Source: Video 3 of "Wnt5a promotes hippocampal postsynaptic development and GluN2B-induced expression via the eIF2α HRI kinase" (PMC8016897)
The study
(Scientific Reports, 2021; title left out because it states the result) the authors treat mouse hippocampal neurons, brain slices and synaptosomes with the secreted ligand Wnt5a and study synapse structure, the GluN2B subunit of the NMDA receptor, and whether the kinase HRI, which phosphorylates eIF2α, is involved.

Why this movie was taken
It is one of four movies comparing F-actin dynamics under different treatments: control (Video 1), recombinant Wnt5a (rWnt5a, Video 2), rWnt5a plus the HRI inhibitor HRI-i (Video 3, this one) and HRI-i alone (Video 4). The treatment is assigned from the video number; no label in the frames confirms it.
What is shown: a live primary hippocampal neuron from C57BL/6J mouse embryos (day 18), transfected with EGFP-LifeAct at day 7 in vitro and filmed at day 10, after 1 h of treatment. The single grey channel is EGFP-LifeAct, which labels F-actin. Spinning disc microscope, 100x oil objective, 37 °C. One panel; one frame every 3 s, printed clock 00:00 to 01:30 (min:s). A scale bar is drawn in the first frame, but its length is not given.

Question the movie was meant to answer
How do the F-actin signal and the dendritic protrusions behave over time in a neuron given rWnt5a together with the HRI inhibitor?

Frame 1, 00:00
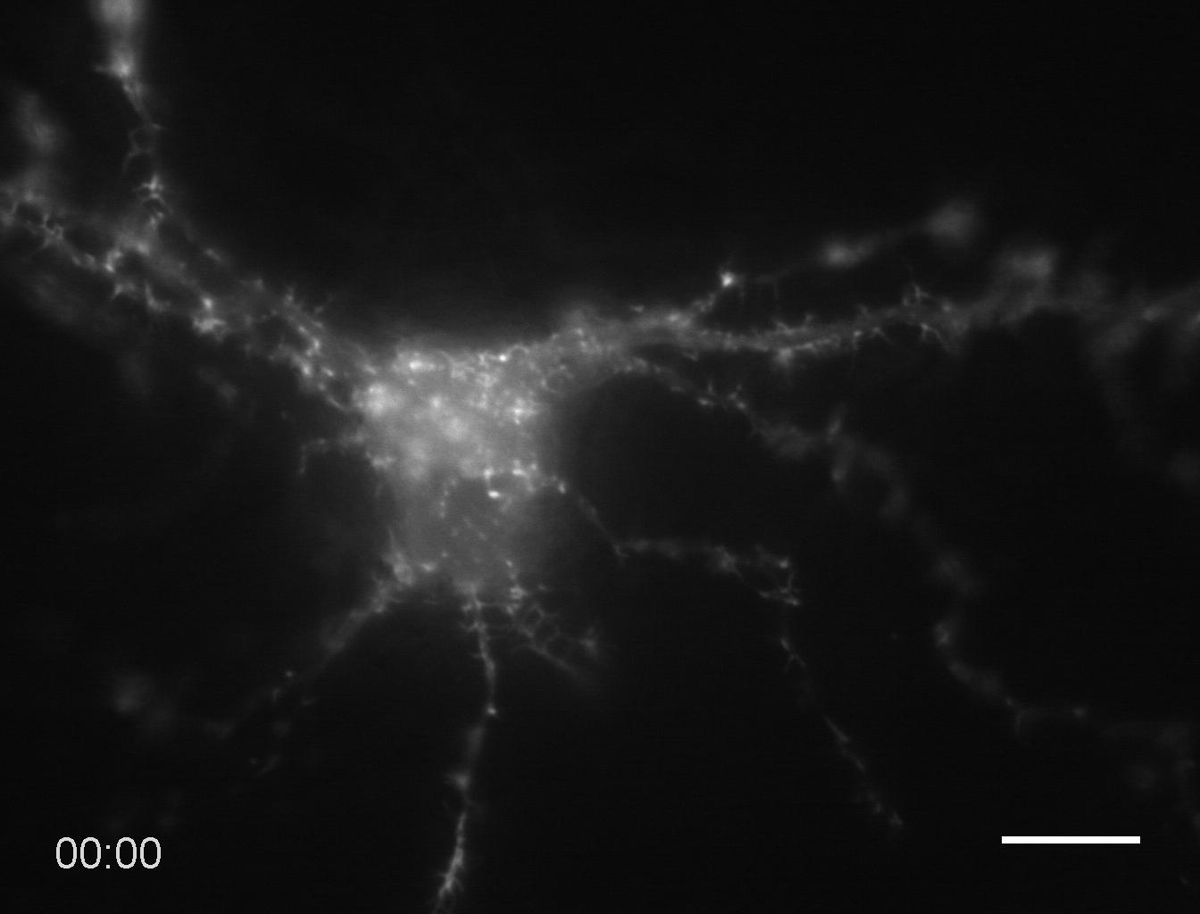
This young hippocampal neuron, ten days in culture, is at the stage when dendrites bear many filopodia and immature spines, the protrusions that sample for presynaptic partners. Actin filaments support them, growing at their membrane-facing ends while disassembling elsewhere, so a protrusion can lengthen, bend or withdraw within seconds even if total F-actin barely changes. EGFP-LifeAct reports where filaments are concentrated, although unbound probe adds haze in thick regions.

Wnt5a is known to act on the cytoskeleton through non-canonical pathways. HRI phosphorylates eIF2α, which lowers general translation but lets certain mRNAs be translated. The assigned treatment, rWnt5a plus HRI inhibitor, asks whether actin behaviour under Wnt5a depends on HRI. The hour of exposure is already over, so this frame is a treated state, not an untreated baseline.

The neuron keeps an elaborate arbor: thick dendrites leave the upper soma on both sides, and thinner neurites extend below. F-actin is concentrated in puncta and short, often branched protrusions along the dendrites, and in patches and small ring-like structures over the soma, probably cortical actin. Below the soma, fine processes form a mesh. Dendrites therefore retain protrusions under this treatment, but one frame cannot show their turnover, and several distal branches lie out of focus.

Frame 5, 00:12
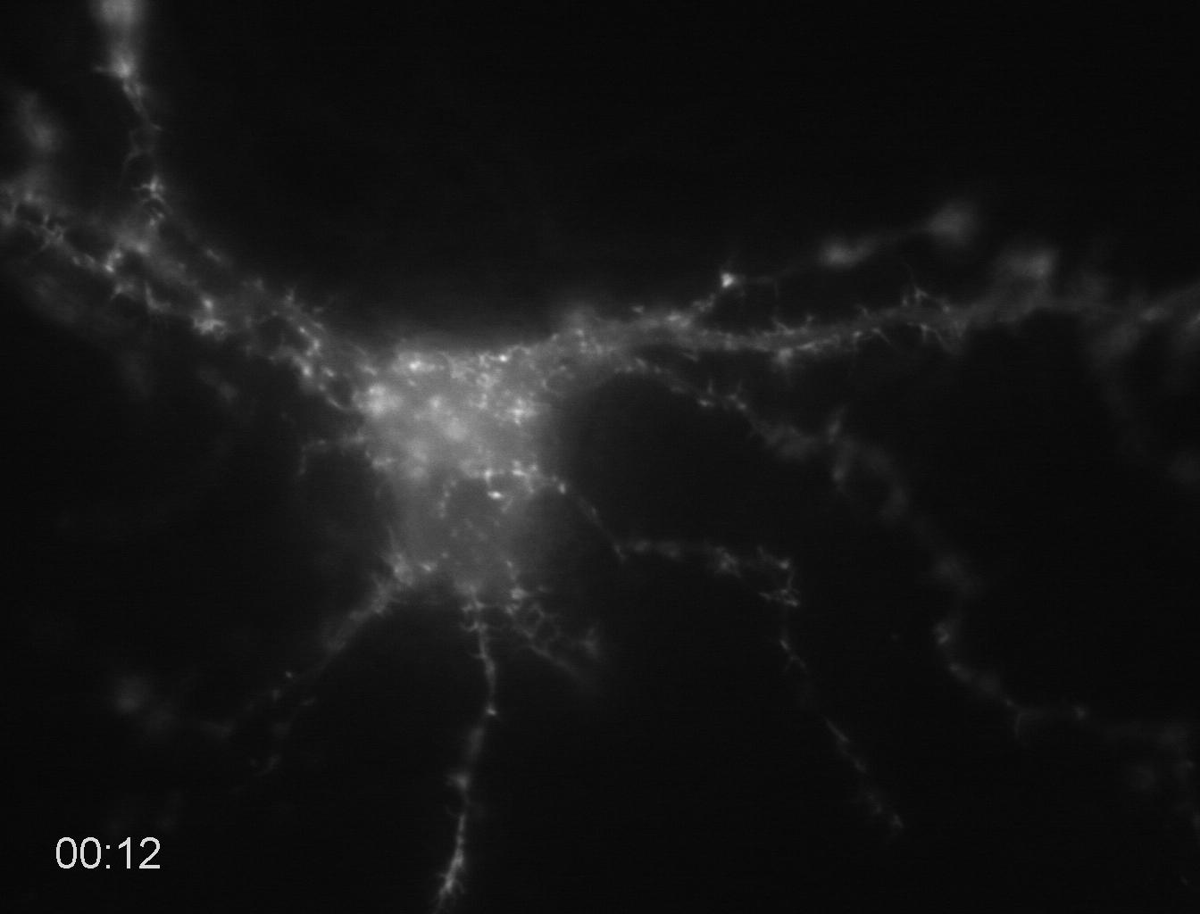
The neuron holds its actin architecture nearly steady over these 12 seconds. The same puncta and branched protrusions persist along the thick dendrites, the bright patches and rings keep their places over the soma, and the mesh below it remains. The one visible growth is small: a faint side filopodium, rooted at a bright punctum on the long descending neurite, lengthens by about 3% of the scale bar, so actin assembly probably exceeds disassembly and rearward flow at its tip. The neurites themselves neither extend nor retract measurably.

A stable outline does not mean the filaments are static. LifeAct reports how much F-actin is present, so assembly balanced by disassembly would leave each punctum looking unchanged. In other neurons, the dynamic pool of spine actin turns over with a time constant below one minute (PMC4122166), and filopodia often move only a fraction of a micrometre in 12 seconds. This pause is therefore probably too short to say that Wnt5a with HRI inhibition stabilises protrusions; the rest of the movie, compared with the other treatments, has to test that.

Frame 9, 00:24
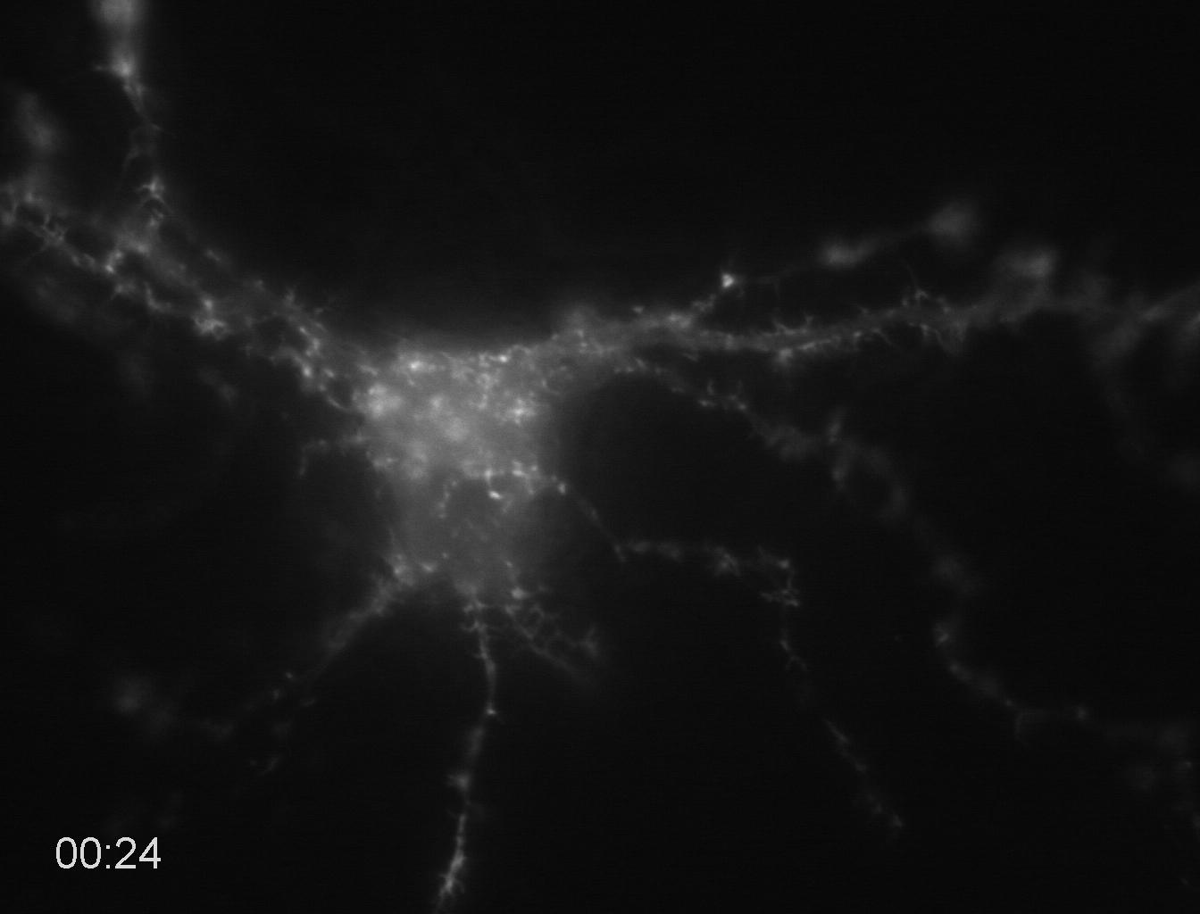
The neuron keeps its overall F-actin layout but begins to reshape fine protrusions. On the thick dendrite that leaves the soma on the side of the bent thin neurite, two puncta on the outer edge were already joined by a faint actin strand; that strand now bows outward and gains F-actin relative to the dendrite shaft, as local polymerisation or bending of a protrusion would do. The cortical patches on the soma and the loops of the mesh otherwise hold their shape.

LifeAct signal has dropped by nearly a fifth since 00:00, over the soma, the dendrites and the out-of-focus branches alike. Because the puncta do not dissolve into diffuse haze, as would be expected if filaments broke down and released the probe, the drop is more likely bleaching than actin loss.

The neuron is therefore not undergoing rapid actin collapse or a burst of filopodial growth under the assigned rWnt5a plus HRI inhibitor. That does not show that HRI inhibition limits the motility: any remodelling during the hour of treatment came before filming.

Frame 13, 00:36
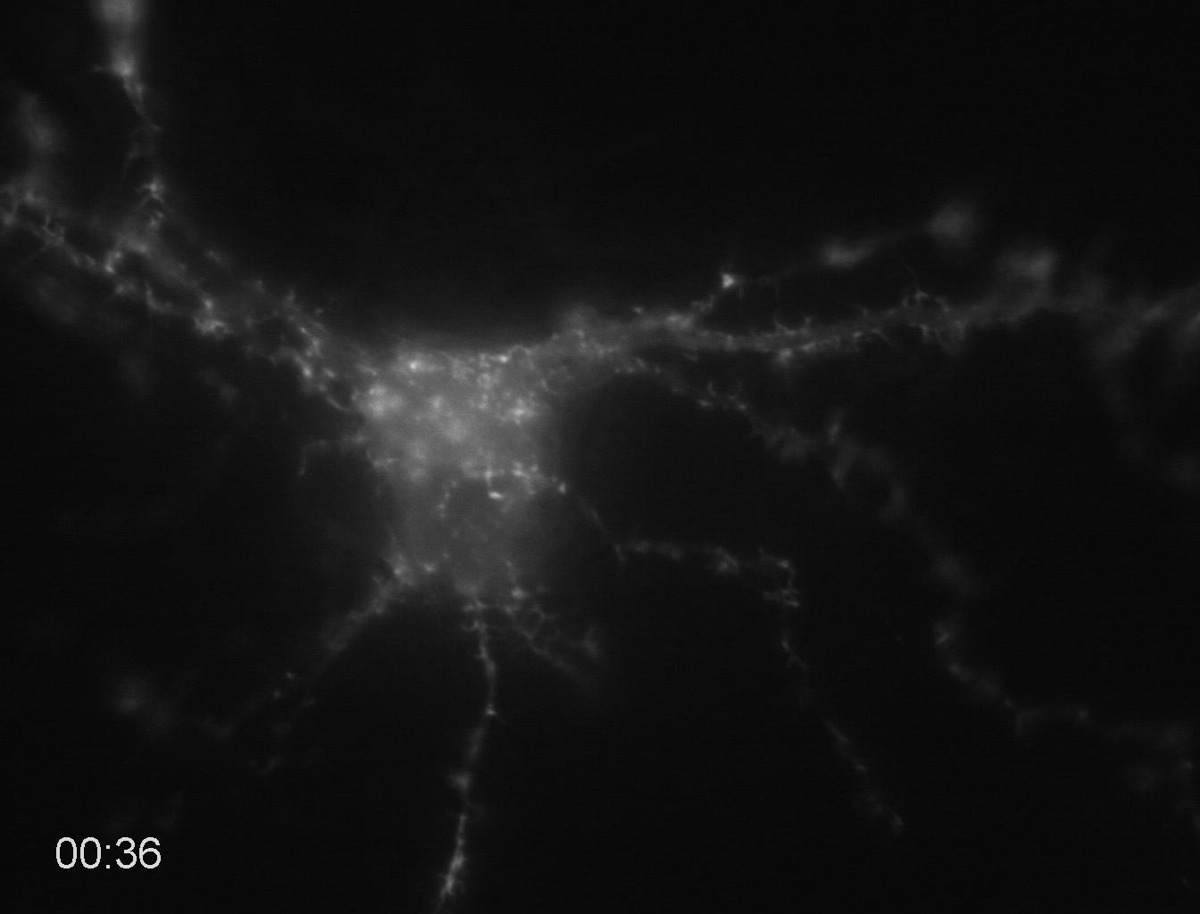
The neuron completes a small local rearrangement while keeping its general F-actin pattern. The bowed strand on the thick dendrite becomes a clear arch between its two puncta, about a fifth of the scale bar across, and on the opposite edge of the same dendrite a patch of F-actin becomes brighter relative to the rest of the cell. Past the bend of the thin neurite, one prong of a small fork shortens while the other stays, so disassembly or rearward flow probably exceeds assembly in that prong. A slight local focus change could contribute to each.

Persistence of most puncta to 36 seconds makes it more likely that they are maintained actin assemblies, probably immature spines or cortical patches, rather than brief bursts of polymerisation. Branched or crosslinked networks anchored to the membrane could keep their shape while individual filaments are replaced, but LifeAct cannot reveal that replacement here. The further dimming, shared by soma and neurites, still fits bleaching. Whether HRI inhibition contributes to this limited motility remains open without the companion movies.

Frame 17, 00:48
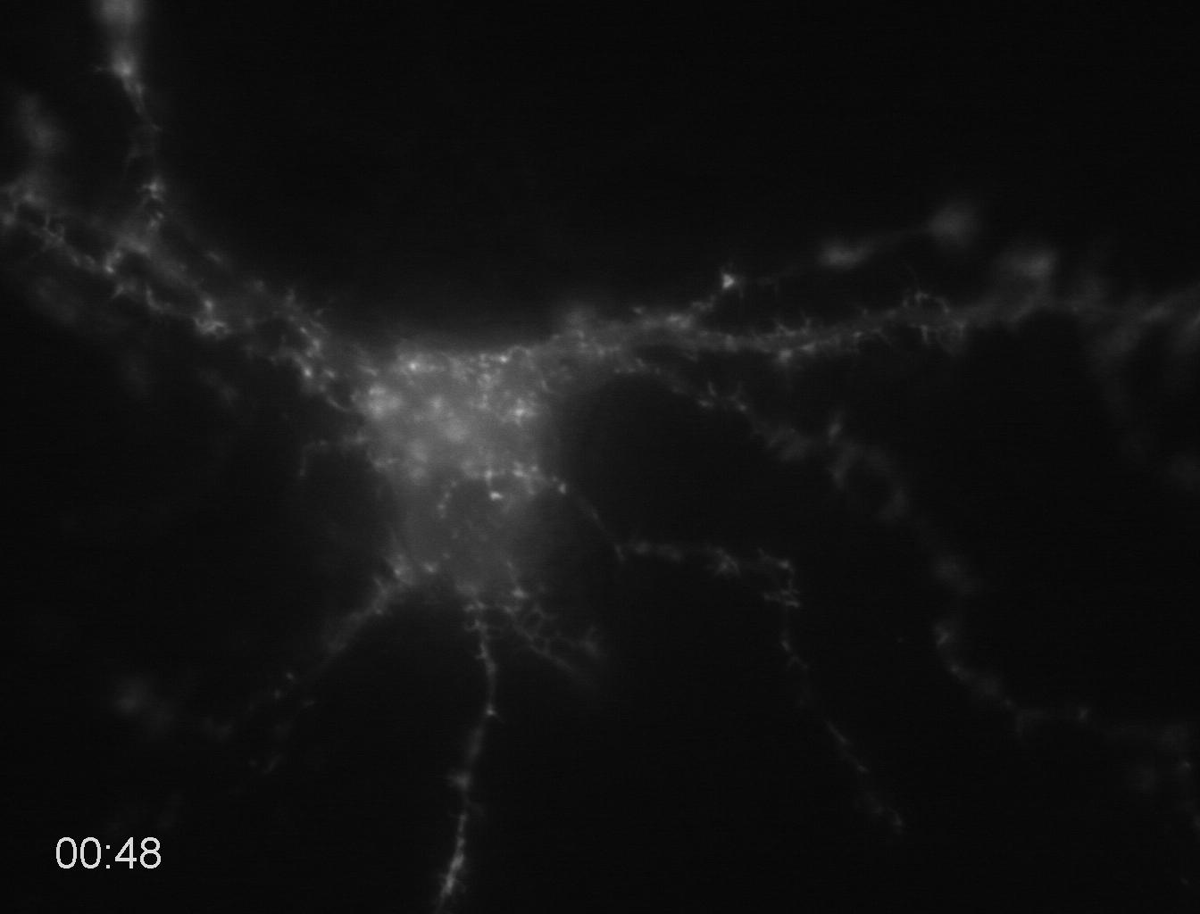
The neuron keeps remodelling fine actin strands inside a layout that is otherwise stable. On the edge of the thick dendrite opposite the arch, an F-actin strand strengthens between a punctum and the brightening patch beyond it. In the mesh beneath the soma, one cross-strut starts to gain F-actin while the space beside it stays dark, which looks like local assembly or bundling rather than a change of the whole mesh. The arch and the somatic patches hold. About a third of the LifeAct signal has now been lost everywhere, as bleaching would do.

The observation is approaching the turnover time of the dynamic actin pool in other spines, which is below one minute (PMC4122166). If similar rates apply here, many filaments have probably been replaced inside protrusions that kept their shape. Long-lived, capped or crosslinked filaments would look the same. LifeAct cannot separate these because it binds F-actin only with micromolar affinity (PMC7717565) and probably exchanges quickly, so a lasting punctum shows a lasting F-actin concentration, not lasting filaments. Photobleaching recovery of labelled actin could distinguish them.

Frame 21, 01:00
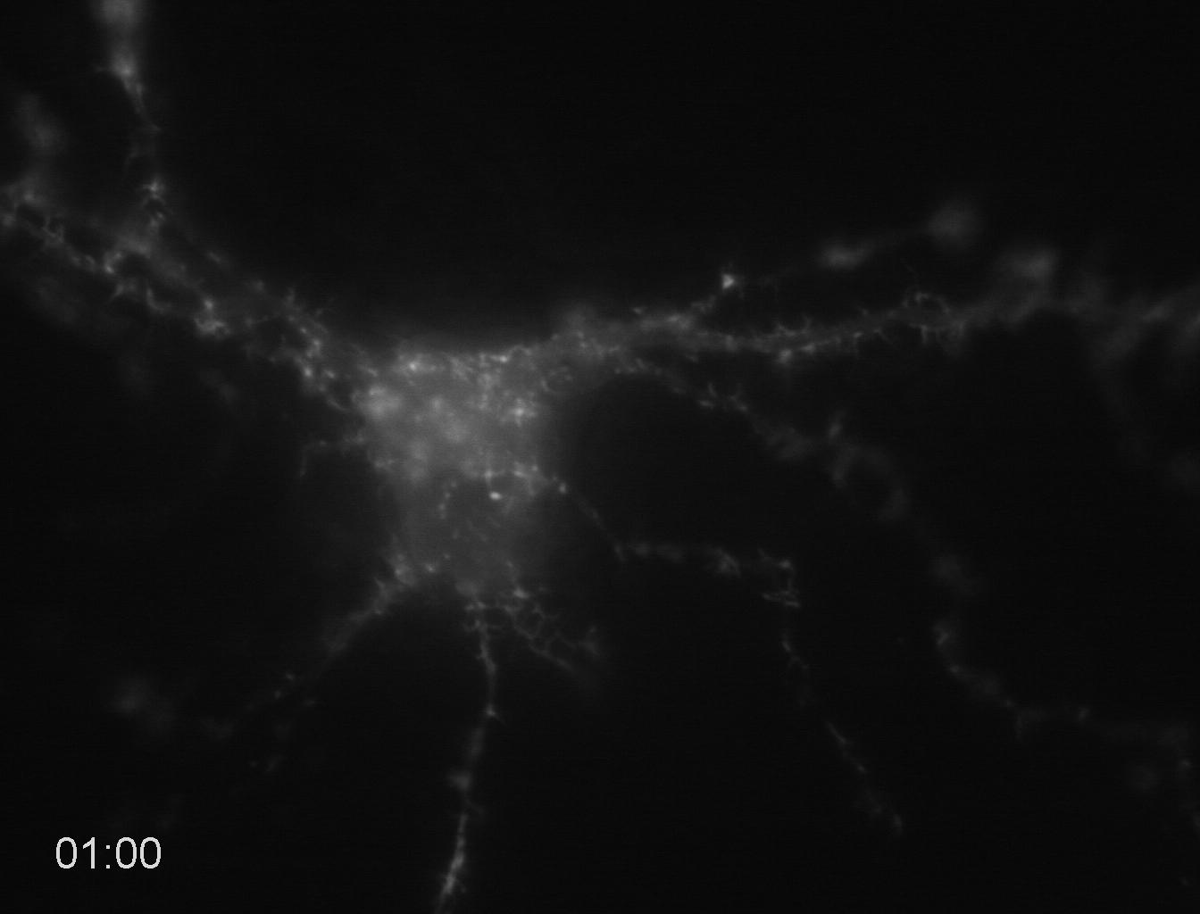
The neuron has kept its main F-actin layout for a full minute, and the slow changes in fine strands continue. The strand along the edge of the thick dendrite and the cross-strut of the mesh both gain F-actin relative to their surroundings, and a free tip of the mesh turns slightly, as a flexible actin-filled protrusion can. The bright spot at the lower edge of the soma stays. Slight reshaping of the actin cluster where the thin neurite bends is too small to interpret.

Gradual change at a few sites, without a sudden switch, fits how HRI should act. Through eIF2α, the kinase changes which proteins are made; in cortical preparations, an hour of nitric oxide or glutamate raised GluN2B by this kind of route (PMC5312282). Any effect of its inhibition on actin would therefore probably appear as a different level of motility already set during the hour of treatment. The limited motility could be that state, or simply this neuron's own baseline; the companion movies and more cells are needed to tell.

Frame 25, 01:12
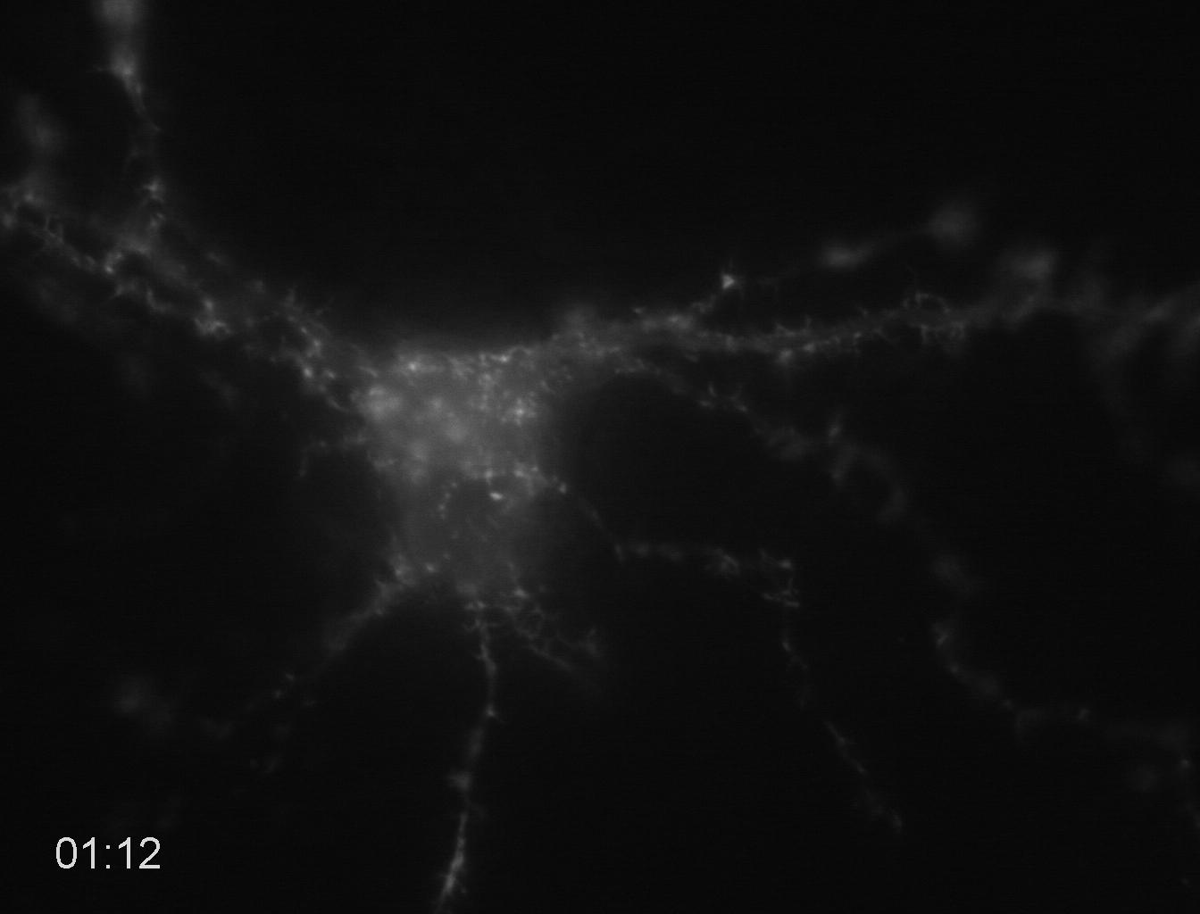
The neuron moves a few fine protrusions while its dendrites and soma keep their pattern. On the thick dendrite, nearer the soma than the arch, a straight filopodium begins to bend, its outer part swinging from oblique toward parallel with the shaft. Between the descending neurite and the mesh, a thin strand gains F-actin clearly, by about a fifth relative to the overall signal.

Survival of the protrusions is in itself weak evidence for stabilisation, since many dendritic filopodia in other young neurons outlive 72 seconds even when motile. Tip movement says more. In cultured cortical neurons filmed every 5 seconds, a sizeable minority of dendritic filopodia counted as non-motile even in the control condition (PMC9998662), so a mix of moving and still protrusions is not unusual. Here most in-focus protrusions probably have assembly close to balanced by disassembly and rearward flow, while a few tips bend or lengthen. Small excursions could still escape detection in thin tips with little signal. Whether Wnt5a, HRI inhibition or normal maturation sets this level remains unresolved.

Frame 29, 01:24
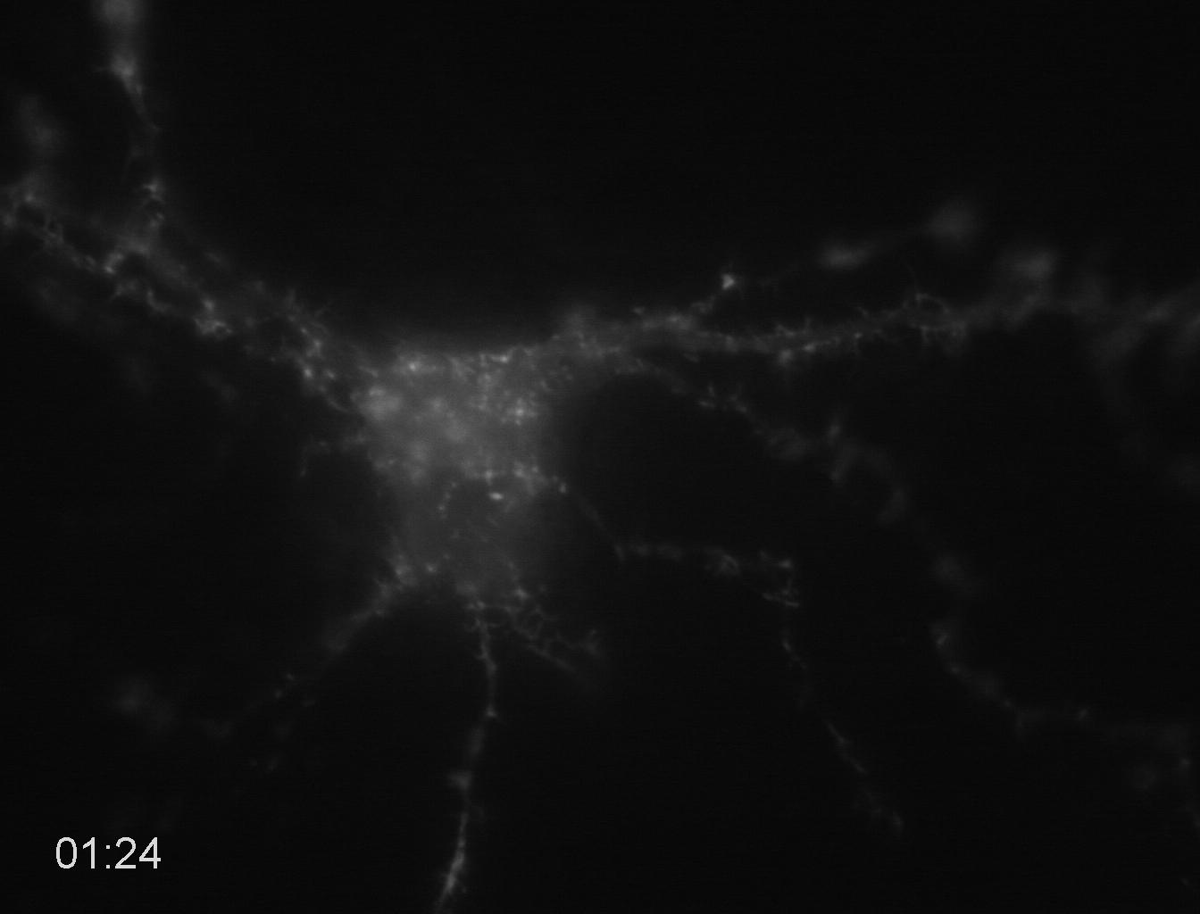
The neuron completes the bend of one filopodium on the thick dendrite: its outer part now runs nearly parallel to the shaft, and F-actin fades from its earlier oblique course. The base stays in place, so this looks like bending of one protrusion rather than loss and replacement, though a small focus change could add to it. The mesh, the arch and the other side protrusions persist.

One possible link between the treatment and motility is the NMDA receptor. In other neurons, activating AMPA or NMDA receptors inhibits actin-driven protrusive movement in spines (reviewed in PMC5938600), and in cortical neurons an HRI inhibitor prevents glutamate-driven GluN2B synthesis (PMC5312282). If Wnt5a also acts through HRI to change GluN2B levels, blocking HRI could alter how strongly synaptic activity restrains actin. That is a guess: LifeAct reports neither calcium nor receptors, and at ten days many protrusions may still lack active synapses. This neuron shows only that most protrusions and its cortical actin are maintained under the assigned treatment while a few tips move.

